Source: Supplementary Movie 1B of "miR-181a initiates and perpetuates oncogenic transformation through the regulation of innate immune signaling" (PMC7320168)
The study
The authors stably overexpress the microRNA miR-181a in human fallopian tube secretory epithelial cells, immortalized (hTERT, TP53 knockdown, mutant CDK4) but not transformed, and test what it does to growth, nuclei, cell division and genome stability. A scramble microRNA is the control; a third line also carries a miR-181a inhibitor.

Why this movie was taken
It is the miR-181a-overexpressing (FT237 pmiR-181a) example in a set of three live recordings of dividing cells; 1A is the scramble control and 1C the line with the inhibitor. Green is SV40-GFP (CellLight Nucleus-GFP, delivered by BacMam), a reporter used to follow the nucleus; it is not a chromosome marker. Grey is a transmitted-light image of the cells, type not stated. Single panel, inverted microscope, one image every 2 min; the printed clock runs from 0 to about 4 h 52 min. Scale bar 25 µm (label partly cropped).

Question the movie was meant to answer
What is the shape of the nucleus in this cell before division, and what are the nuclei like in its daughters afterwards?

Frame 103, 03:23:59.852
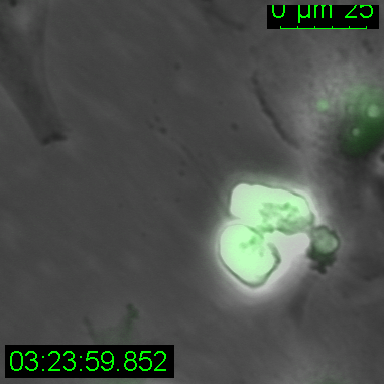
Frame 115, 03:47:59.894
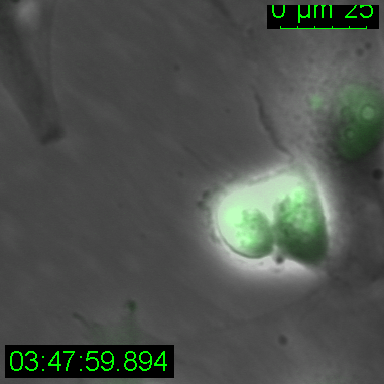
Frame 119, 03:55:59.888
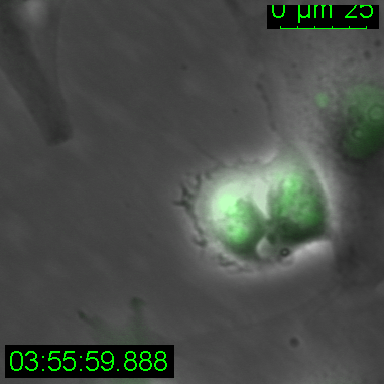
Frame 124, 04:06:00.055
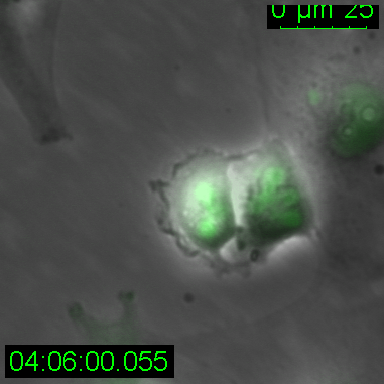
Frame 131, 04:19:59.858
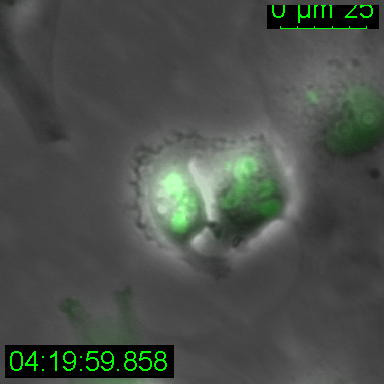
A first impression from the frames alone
A possible chromatin bridge may be tethering the innermost nuclear bodies of both daughters. Frames show: at 3:24-3:36 dark texture runs from the chromosome region of each daughter toward the same contact point, and a narrow strand of the lower daughter reaches up to the contact at 3:28. Once nuclei re-form, the upper daughter's bar and the lower daughter's third body both face that point. From about 4:38 the lower daughter's middle body separates from its neighbours on the sister side, while the daughters' nuclear regions move apart and the dark strand between them becomes thin. Inference: a body left behind near the strand while the rest moves away is what a DNA bridge under tension could produce. It would link the fragmentation, the facing bodies and the persistent bridge in one explanation. Spindle midzone remnants or ordinary cytoplasm could look the same, and no GFP is resolved along the strand.

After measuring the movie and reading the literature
Daughter-cell strand is probably an ordinary midbody bridge
In one filmed division, two daughters with fragmented nuclei stay joined by a thin dark strand and one nuclear piece drifts toward it, but a normally dividing cell shows a similar strand and no DNA link could be shown or ruled out.

The decisive test cannot be run here: the movie has no DNA, nuclear-envelope or midbody label, and its reporter does not mark chromatin. The tests that could be run mostly go against a tether, in one cell (1 of 1).

This miR-181a cell enters division with a lobed nucleus, stays rounded for nearly an hour, then splits quickly. Both daughters rebuild their nuclei as several bodies. The first reader proposed that a DNA bridge tethers the innermost ones.

Much of what was seen is there. Dark texture runs from both daughters to one contact at frames 103-110, and a thin dark strand spans the gap to the end. The lower daughter's middle body leaves its neighbours: its offset from the line joining them grows from 3.3 to 7.0 µm.

The reader's test, constant distance to the strand while the others withdraw, fails. The middle body approaches the strand, 8.6 to 6.3 µm; one neighbour withdraws and the other does not. The sister's facing body moves away, 8.3 to 11.5 µm. Lines from the strand to the two facing bodies meet at about 100°. A one-sided pull is not excluded: the middle body's weak long axis turns toward the strand late on (14-26° off at frames 142-147), though it is nearly round.

The upper daughter has at least three separate nuclear peaks by frames 113-117, before the strand is thin. Her fragmentation therefore does not need stretching. The lower daughter's middle body separates later, so timing does not exclude a pull on it.

Reporter signal on the strand is 0.84 ± 0.38 grey levels, against 50-89 in the bodies. It lies within the spread of shifted positions (-1.2 to +2.0), while an artificial strand of 4 levels was clearly recovered. A filled nucleoplasmic bridge is unlikely; a thin DNA thread would be missed.

A dark strand or stalk was seen in 2 of 2 other SV40-GFP divisions. In 1C it is a knob lying off the line between two smooth nuclei for at least 30 minutes; in 1A it is brief. The full pattern appeared in 0 of 4 other movies opened.

The paper plots nucleoplasmic bridges in roughly 30% of these cells but, in what I could read, claims none here; Supplementary Figs. 2C and 3A were unavailable. Nuclear tension from chromatin bridges is published (PMC12528419).

My inference: an ordinary midbody bridge between daughters with fragmented nuclei, whose bodies rearrange as the cells flatten (about 65%). A tethering bridge is about 12%, an idle one about 18%. Cause remains untested.

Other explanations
1. Chromatin bridge pulling both facing bodies, or only M (the reader's claim or a one-sided version), about 12%. Needed tests: constant M-strand distance (run; against), sister body behaving alike (run; against), straight geometry (run; about 100°, against, though a canal could bend a thread), M drawn out toward the strand (run; nearly round, slight late alignment, inconclusive), reporter in the strand (run; none, but blind to bare DNA), DNA label and laser cut (cannot be run). For: M moves 2.3 µm toward the strand in 22 min; early texture meets at the contact.
2. Thin chromatin bridge present but mechanically idle, about 18%. For: the paper plots nucleoplasmic bridges in roughly 30% of pmiR-181a cells. Against: no direct sign.
3. The texture at frames 103-110 is cytoplasm, midzone or halo rather than DNA: compatible with all the above; both channels clip, so undecided.
4. Bodies arranged around a centrosome/Golgi region or pushed by granules: a possible cause of M's shift, untested.
5. Imaging artefact: no duplicate frames and distances are relative, so rejected for the strand and M's shift.

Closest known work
Nearest: PMC12528419 (opened, passages): daughter nuclei joined by chromatin bridges are under tension and lengthen along the bridge, and nuclei deform less when bridges break. Same idea with DNA and lamin labels; differs in single deformed nuclei, not separate bodies. What is left as new is only an unproven, one-cell suggestion that one piece of a fragmented nucleus is drawn toward the bridge.
PMC7320168 (source, opened): same line; bridges and multinucleate daughters counted; no tether claimed here.
PMC2851613 (opened, passages): HeLa H2B-GFP time-lapse; micronuclei and buds from bridges or detached chromatids; drug-induced and DNA-labelled.
PMC10131833 (opened, passages): ANKLE1 at the midbody cuts bridges and prevents micronuclei; no tethered fragments.
PMC8160109, PMC8699595 (abstracts only): reviews of persistent bridges and the abscission checkpoint.

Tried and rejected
First LoG tracking: before frame 133 the 'M' label sat on the neck between the outer bodies, so those M distances were dropped. Template tracking of the strand drifted 1-2 µm before frame 135; replaced by a ridge fit, whose frames 126-134 followed the lower cell edge and were dropped. GFP in the rounded cell: both channels clip. Movie 3A as a positive control for a GFP thread: nuclei saturate with wide halos; used synthetic injection and shifted positions instead. My earlier statement that 3A nuclei taper while M is round was by eye; measured 3A axis ratios scatter from 1.08 to 1.76 in saturated outlines, so I no longer use it as evidence. My earlier statement that the bodies of both daughters were distinct by frames 111-117 is narrowed to the upper daughter. Literature searches listed no paper on separate nuclear bodies held by a bridge in both daughters.

